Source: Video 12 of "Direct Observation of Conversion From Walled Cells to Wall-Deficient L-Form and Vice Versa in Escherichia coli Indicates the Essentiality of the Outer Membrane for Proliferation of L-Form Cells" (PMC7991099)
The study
The authors use a microfluidic device to film Escherichia coli while cell wall synthesis is blocked by antibiotics and after the antibiotic is removed. They vary the antibiotic, Mg2+, the ceiling height that traps the cells, and outer membrane proteins.

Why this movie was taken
It is part of a set on mutants lacking proteins that connect the outer membrane and the peptidoglycan wall. Here the cells lack ompA (BW25113 background). Phase-contrast time-lapse, no fluorescent marker. Left panel: ceiling height 0.7 µm. Right panel: 1.1 µm. Cells are in hypertonic NB/MSM medium (sucrose, Mg2+) under anaerobic conditions. Penicillin G (PenG) is added at time 0 and removed after 12 h; the label in each panel gives + or − PenG. One image every 10 min, clock in h:min, 00:00 to 24:00. The dark square-like structures at fixed positions are braces of the device plate. Scale bar 5 µm in the matching figure; its length is not stated for the movie.

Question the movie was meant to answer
How do cells without OmpA look and behave during PenG treatment and after its removal, and does ceiling height make a difference?

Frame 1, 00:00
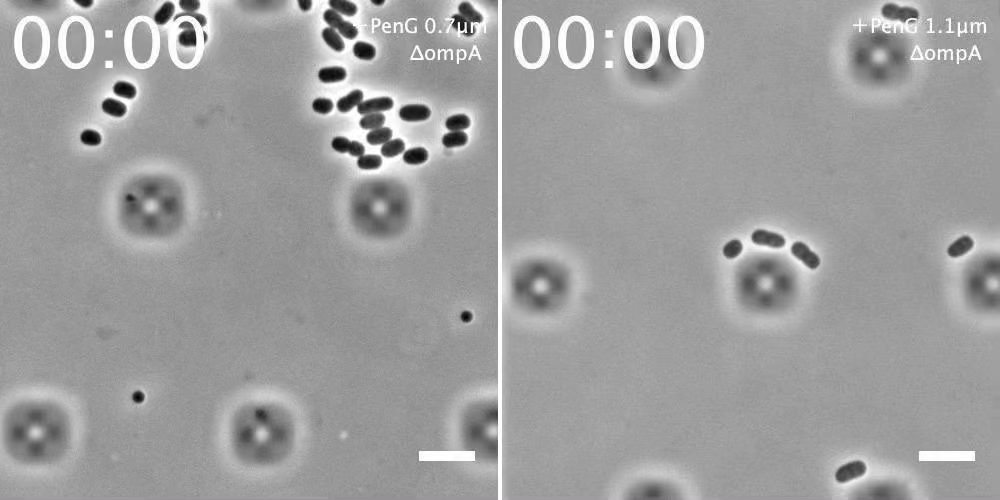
These E. coli cells still have the rod shape that their peptidoglycan wall imposes, so at time 0 PenG has had no visible effect. The wall is a thin mesh between the inner and outer membranes. It resists turgor, and penicillin-binding proteins keep extending and crosslinking it while hydrolases cut it. PenG acylates those enzymes, so cutting outpaces repair. In ordinary medium such cells usually burst; here sucrose lowers the net turgor and Mg2+ steadies the membranes, which could let wall-deficient cells survive. Anaerobic conditions probably also limit oxidative damage.

These mutants lack OmpA, an abundant outer membrane protein whose periplasmic domain binds peptidoglycan noncovalently. Lpp and Pal, other links to the wall, should remain. The test is whether cells with this weaker coupling can keep their envelope intact without a sound wall and rebuild rods after 12 h, and whether a tighter ceiling changes that.

Most cells are short, phase-dark rods, indicating dense, retained cytoplasm, and several are pinched at midcell, consistent with division under way. A few in the 0.7 µm cluster are paler, perhaps less dense or already compromised. Two small round bodies lie apart there, possibly minicells or debris. The 1.1 µm chamber starts with far fewer cells, mostly beside braces, which limits comparison.

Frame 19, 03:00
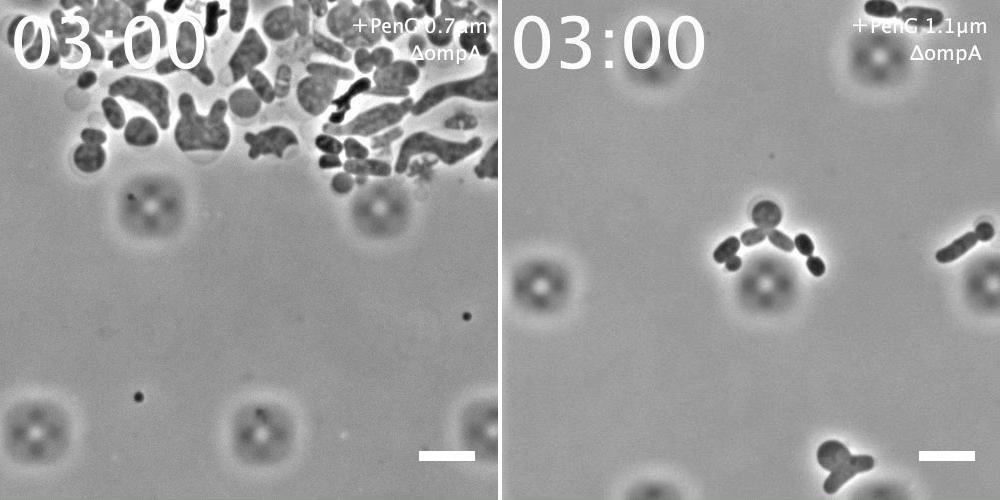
The cells keep growing while their walls fail. For about 90 min they mostly lengthen as rods, so the existing wall still sets shape and metabolism continues. Membrane then escapes through local weak points. In the 1.1 µm chamber, a bulge emerges at the pinched midcell of a dividing cell by 01:30 and swells into a sphere, while another forms near a pole by 02:30. Septal sites are probably vulnerable because hydrolases cut there while PenG blocks repair. A neighbouring pair instead turns abruptly dense and stops growing by 01:20, probably after losing water or membrane energy.

At 0.7 µm, bulging begins around 01:50 and spreads until 03:00, yielding broad, lobed bodies, probably because the low ceiling forces growth sideways. Pale blisters beside some cells at both heights suggest outer membrane lifting from the cytoplasm. Wild-type cells under PenG form them too in the study's companion movie, so OmpA loss is not required. Ragged, pale remnants indicate some lysis; a shrunken dark cell may be dying.

The initially paler cells also elongated, so paleness alone did not mark them as compromised.

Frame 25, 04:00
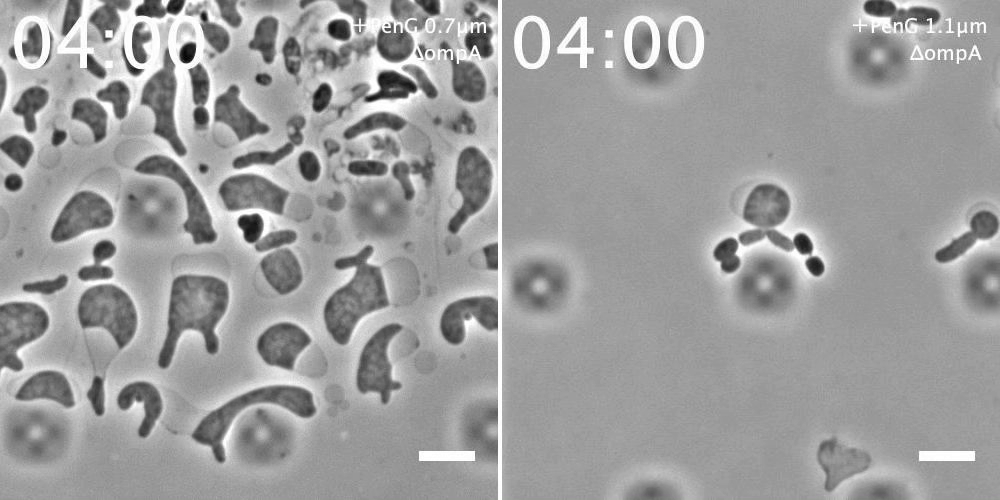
At 0.7 µm the cells grow on as flattened, wall-weakened bodies while their envelope layers separate. Blisters that were small at 03:00 become large, clear compartments, often on one side of the cytoplasm. This supports the earlier reading: outer membrane probably outgrows or detaches from the inner membrane and encloses swollen periplasm. The cytoplasm stays dark and mottled, so the inner membrane mostly holds. Narrow rod-width legs persist on several bodies, probably old poles that still retain wall.

One long cell at the advancing edge pulls apart between 03:40 and 03:50 into two cytoplasmic bodies sharing a clear envelope; by 04:00 only a thin strand spans the gap. This resembles L-form-like fission, possibly by membrane tension rather than a septum. Growth behind, perhaps helped by flow, spreads the population outward.

At 1.1 µm, the midcell sphere nearly doubles in area between 03:10 and 04:00 and its blister becomes lopsided, so growth there is brisk, while several dark neighbours barely change. The lobed cell fades from 03:40, indicating lost cytoplasm and probable lysis, so survival there is uneven.

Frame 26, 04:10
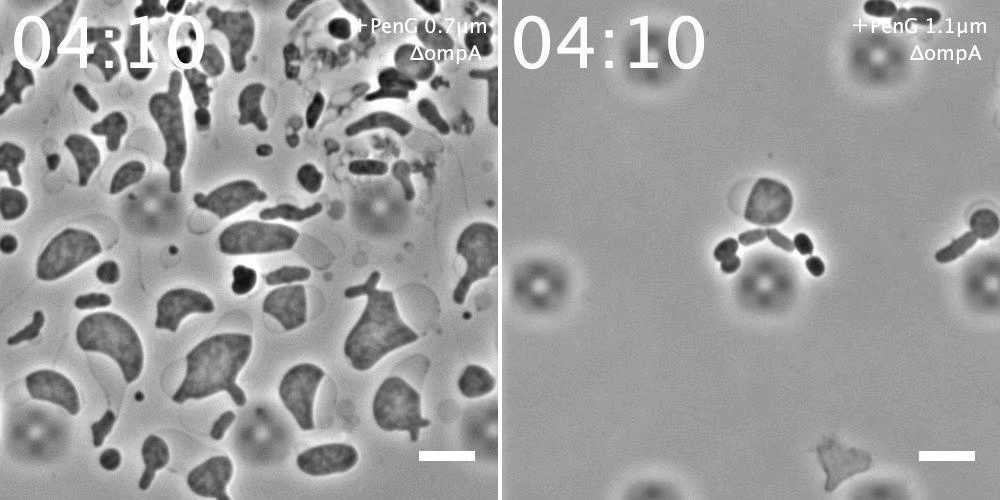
At 0.7 µm, some wall-weakened cells break into smaller bodies as the population pushes outward. The long cell arched around a brace is gone. Nearby lie a small cytoplasmic body inside a roomy clear envelope and a larger crescent with short legs, with a fine thread on the path between them. They are probably its two halves, stretched apart across the brace, though ten-minute sampling misses the break. Nearby, a round body loses its neck to a rod-shaped piece. Both fit the earlier L-form-like fission: without a rigid wall, pulling can thin a membrane bridge until it parts and reseals. Pieces that stay dark have kept their cytoplasm, but their ability to grow is untested.

Cells shift outward by different amounts and rotate, so crowding or flow may supply that pull.

At 1.1 µm, where cells are sparse, none divides. The swollen cell's cytoplasm flattens against a wider clear compartment, suggesting continued periplasmic swelling; its neighbours and the pale lysed remnant barely change.

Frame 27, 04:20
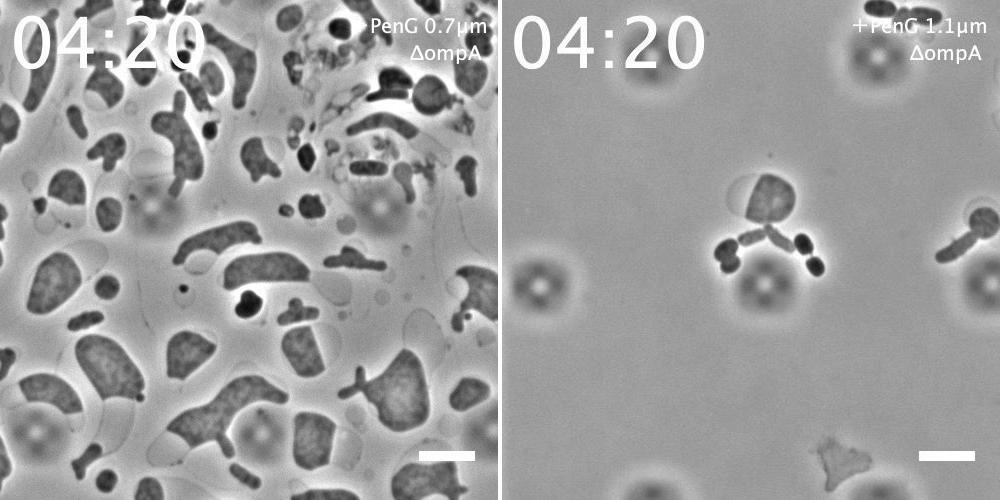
At 0.7 µm, the wall-weakened cells behave as soft bodies: they change shape within one interval while largely keeping dark cytoplasm. The long cell with a leg at each end bends, yet both legs stay narrow and straight, supporting the idea that these old poles retain wall while the body between them has little. A crescent becomes compact, and the cell beside the brace stretches around it.

The cytoplasm also reshapes inside its clear compartment. One crescent becomes a dome with a flatter face toward the blister, and another cell lengthens and thins around one. The inner membrane is probably adjusting to local pressure and tension within an outer membrane it no longer follows.

Tiny shrunken bodies and a loose thread travel outward alongside growing cells, strengthening the case that flow or collective crowding moves them. I see no new fission I can trace.

At 1.1 µm, the swollen cell keeps enlarging, and a small nub appears at the junction of the two rod arms beneath it, so membrane may be escaping again at the old division site. The dark neighbours barely change.

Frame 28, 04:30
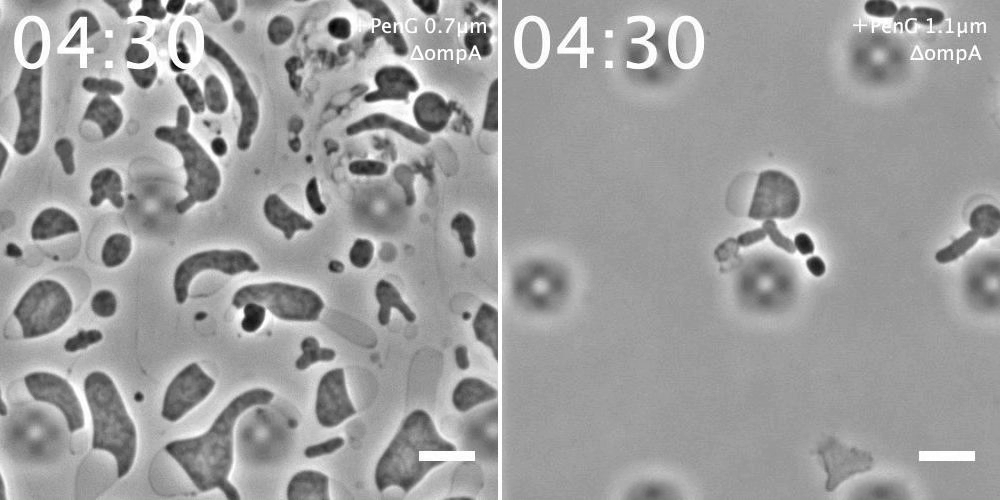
At 1.1 µm, one of the small dark cells beside the brace lyses after more than an hour of little change. Its dense, lobed body becomes a pale cluster of vesicle-like outlines within one interval, so cytoplasm has escaped and only membranes and wall remnants are left. The abruptness suggests an envelope defect that suddenly gave way, probably where the wall was cut without repair, though ten-minute sampling misses the rupture. Thus a dark, compact look did not mean a cell was stable. The failure stays local: the swollen cell and the other dark pair keep their contrast, and the nub between the two rod arms is now a small distinct bulge.

At 0.7 µm, I see no comparable loss among the cells I can follow. The crescent curls further around its growing clear compartment, and another cell gains a distinct clear pocket at one corner, consistent with continued periplasmic swelling that reshapes the cytoplasm. A neighbouring cell bends around a shrunken dark body, showing again how easily these wall-weakened cells deform on contact.

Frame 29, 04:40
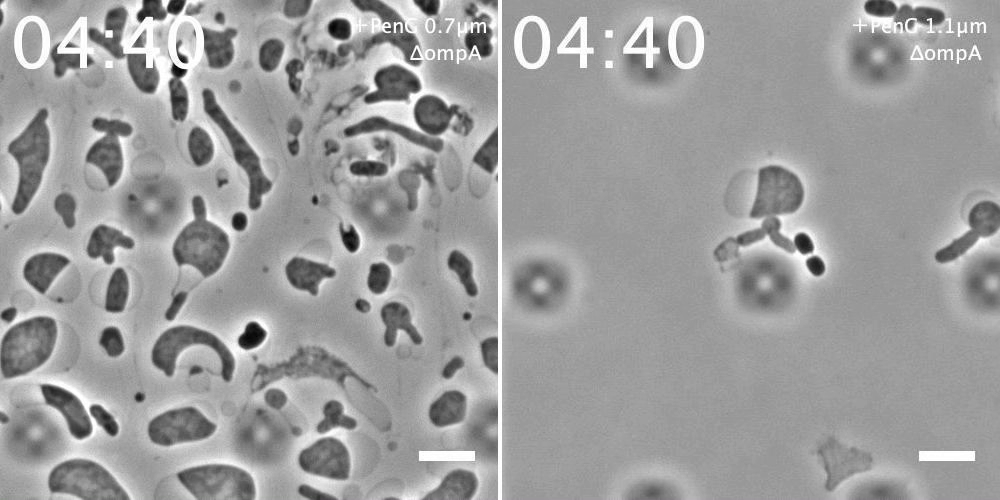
At 0.7 µm, one wall-weakened cell lyses while another separates its cytoplasm from an old pole. The cell that was bent around the shrunken dark body has become a pale, ragged sheet, so its inner membrane failed and cytoplasm escaped within one interval. Its clear blister remains recognisable, suggesting that outer membrane can outlast the cytoplasm. The dark body now lies apart, but whether contact contributed to lysis is unknown.

Nearby, a legged cell, most likely the same one seen at 04:30, rounds up. A clear compartment now separates its main body from a dark, rod-width leg, while a faint envelope still joins them. Inner membrane probably pinched off at the leg's neck while outer membrane stayed continuous. Surviving wall may keep that leg straight.

Another oval cytoplasm narrows to a spindle between clear pockets, consistent with inner membrane reshaping inside a loose outer membrane.

At 1.1 µm, the lysed remnant clears further. The bulge between the two rod arms about doubles in area, so a second body is escaping from the old division site beneath the swollen cell, which also grows. The dark pair stays unchanged.

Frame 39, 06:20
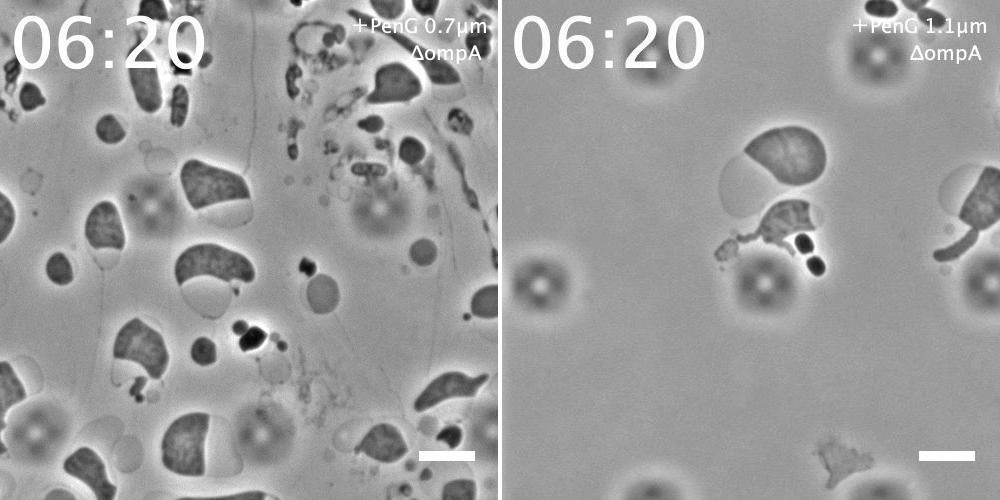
At 1.1 µm, one dividing cell has given two wall-deficient bodies. The bulge at the junction of its rod arms enlarges steadily, about fivefold in area since 04:40, and from 05:00 a clear gap parts it from the large swollen cell above. The arms thin as it fills, so their cytoplasm probably drains into it through the weakened division site. By 06:00 it is a mottled, lobed body with its own clear compartment. The large cell also keeps expanding its cytoplasm, about 1.3-fold, and its periplasmic blister, so biosynthesis continues without rod growth. The cell at the field's edge swells similarly beside its persistent rod-shaped leg. Two dark neighbours stay unchanged, perhaps dormant or dead.

At 0.7 µm, cells keep moving outward and fewer remain in view, so the population turns over and individuals are hard to follow. Those present increasingly have smooth bodies, one large periplasmic compartment and fewer legs, probably because residual polar wall is degraded or shed. Fine threads trail from some, perhaps membrane tethers drawn out by movement. Some cells abruptly shrink and darken around 05:00, smooth pale bodies suggest diluted cytoplasm, and the ragged lysed sheet disperses, so loss continues alongside survival.

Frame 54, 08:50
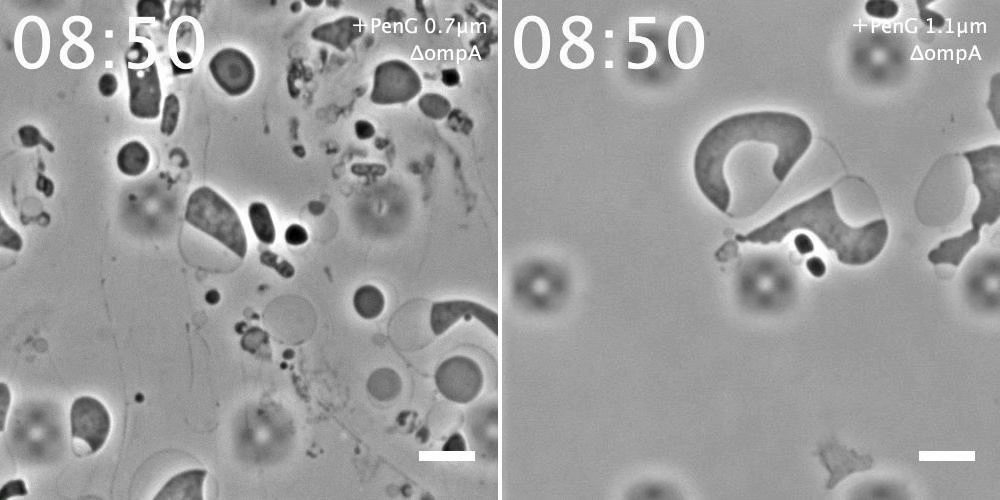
At 1.1 µm, the wall-deficient cells keep enlarging without dividing, and inner and outer membranes now behave largely as separate surfaces. The biggest cell's cytoplasm arches by 06:40 into a crescent, is compact again at 07:40, then curls into a horseshoe around a clear compartment by 08:50. This reversal suggests a fluid inner membrane shifting with local pressure and tension, while net growth adds membrane and cytoplasm. A faint strand of envelope spans the gap to the lower cell, so they may share outer membrane. That lower cell spreads steadily. The edge cell's leg carries a faint clear bleb from about 07:30 but stays rod-like until 08:20; by 08:50 it is wider and lobed and the bleb is larger, probably as its residual wall fails. The two dark neighbours remain inert.

At 0.7 µm, different cells keep passing through, so growth cannot be followed individually. Many carry their periplasmic compartment on the leading side, and some bend around a stationary dark body. That body fades after 08:20, consistent with late lysis, while pale ghosts and threads remain as fewer cells occupy the view.

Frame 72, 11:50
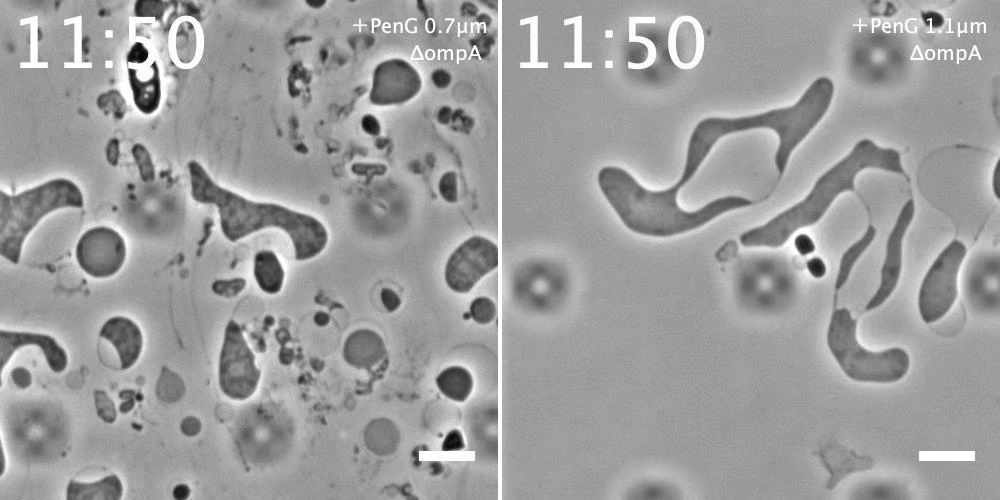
Still under PenG, the wall-deficient cells at 1.1 µm move from swelling to stretching and fragmenting. The envelope strand between the two central cells snaps at 09:00, so that link was only a tether. The upper cell's horseshoe nearly encloses its clear compartment by 09:50, then lengthens; by 11:50 it has blunt outward lobes joined by thin cytoplasmic strips. The lower cell gains a second clear compartment around 09:50. Its cytoplasm thins between the two, and between 11:20 and 11:50 it resolves into an arm, two spindles and a boot-shaped piece, linked by fine strands. Continued growth has probably made more inner membrane than a compact shape needs, while expanding periplasm squeezes narrow necks until they part. Shared outer membrane may still join the pieces, so this is not clearly complete division. The edge cell's former leg becomes a separate oval with its own blister.

At 0.7 µm, cells keep passing through and ragged ghosts linger, but large, mottled cells arrive, increasingly from 10:50, so growth evidently continues upstream. The mottling may reflect nucleoids. No rods re-form, as expected while PenG remains.

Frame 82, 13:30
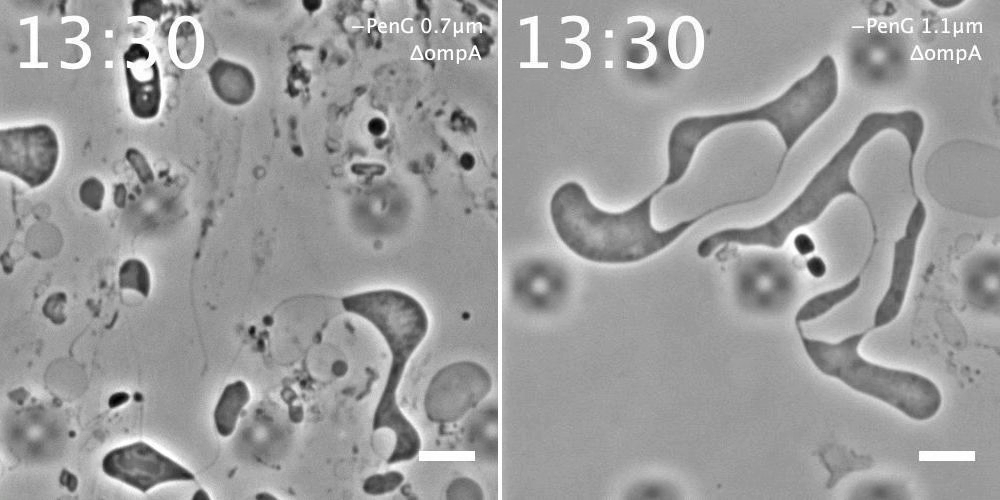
Removing PenG has not restored rods in the 90 min after washout; the cells still behave as wall-deficient bodies. PenG-acylated enzymes recover slowly, so cells probably need newly made penicillin-binding proteins, then must rebuild a wall with little template.

At 1.1 µm, the edge cell lyses between 12:10 and 12:20, so washout does not rescue it. Its cytoplasm becomes ragged remnants, but its large outer compartment rounds up and turns slightly greyer, perhaps because outer membrane resealed around leaked cytoplasm. The two surviving cells keep lengthening: the upper one's end thickens and curls, while strips beside its clear compartment thin to threads. The lower cell's boot straightens, but it remains joined to its spindles, supporting incomplete division.

At 0.7 µm, a lobed cell smooths into a dumbbell by 12:20, and its bridge thins over trapped ghosts by 12:40. By 12:50 it has parted into two dark bodies, and a fine strand remains at the gap. The right-hand product is already thinning at a new neck by 13:30, so tension-driven, L-form-like fission apparently continues without PenG.

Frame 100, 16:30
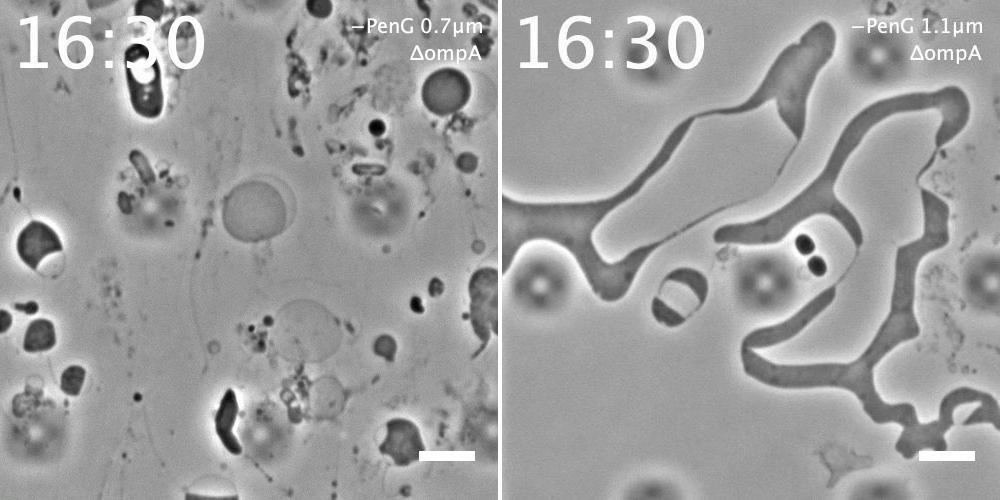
Four and a half hours after washout, the wall-deficient cells still grow and divide by irregular fission, with no normal rods. At 1.1 µm, the lower cell's narrow tip curls, gains its own clear compartment by 14:30 and parts at 15:10, while the parent's end springs back to a blunt round tip, as a fluid membrane would once its neck breaks and reseals. The freed body then enlarges, with cytoplasm at both ends of its clear compartment, so the product can grow. Elsewhere in that cell, the strand joining one spindle to the boot widens into a thick neck, so linked pieces can exchange or regain cytoplasm rather than always parting. The boot lengthens into a tube that turns lobed and kinked after 15:30; patchy new wall could stiffen it, but membrane excess or instability could also do this.

At 0.7 µm, a stretched cell becomes beaded by 15:00 and a chain of small bodies by 15:30, which then spread apart. This resembles pearling, where tension squeezes a soft tube into beads. Nearby, a round cell stops drifting, swells and pales, probably diluting its cytoplasm through a failing inner membrane as it slowly dies.

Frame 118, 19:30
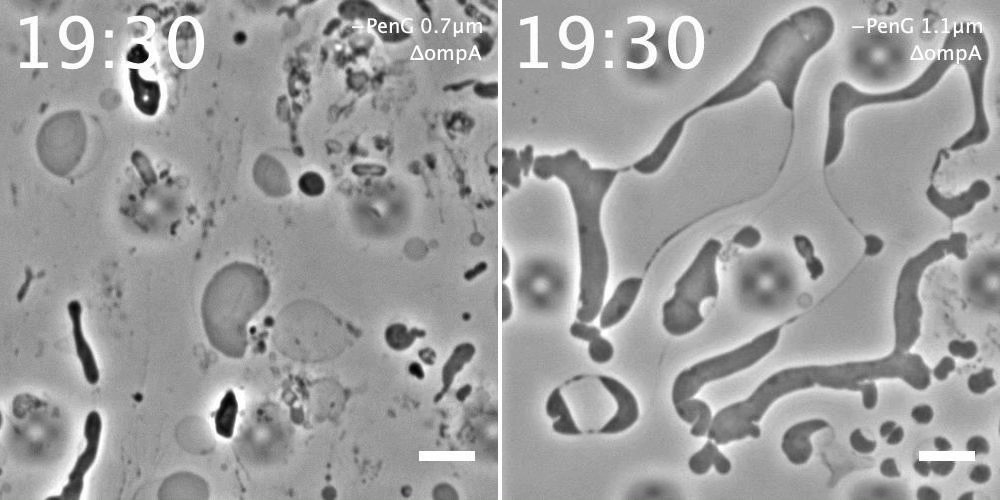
Five to seven hours after washout, a soft cell at 0.7 µm gives rise to rods. At the field's edge, a mottled, blistered cell extends narrow legs into rod-width tubes by 17:40, then breaks between 18:00 and 18:40 into a round body, a club and several slender tubes. A short rod lies free beside the broken arm at 18:40, probably its severed tip; it lengthens and is waisted by 19:20, while the club thickens in place. Even width and midcell pinching suggest renewed lateral and septal wall synthesis, perhaps seeded by old wall in the legs. Another cell sheds its blister and is drawn into a long dumbbell that parts by 19:30, which tension alone could explain. The swollen pale cell, which I called dying, stays intact and drifts on, bending against debris.

At 1.1 µm, the kinked tube breaks into lobed pieces by 17:30 and many small bodies by 18:30; clear slits then divide some cytoplasms inside one outline. Notches spread along both networks and tips pinch into beads. FtsZ-guided septa are possible, but membrane instability would suffice. An arm beside the brace separates by 18:40. The cell with two cytoplasmic caps mainly enlarges. The long-inert dark pair pales between 18:10 and 18:30, probably lysing.

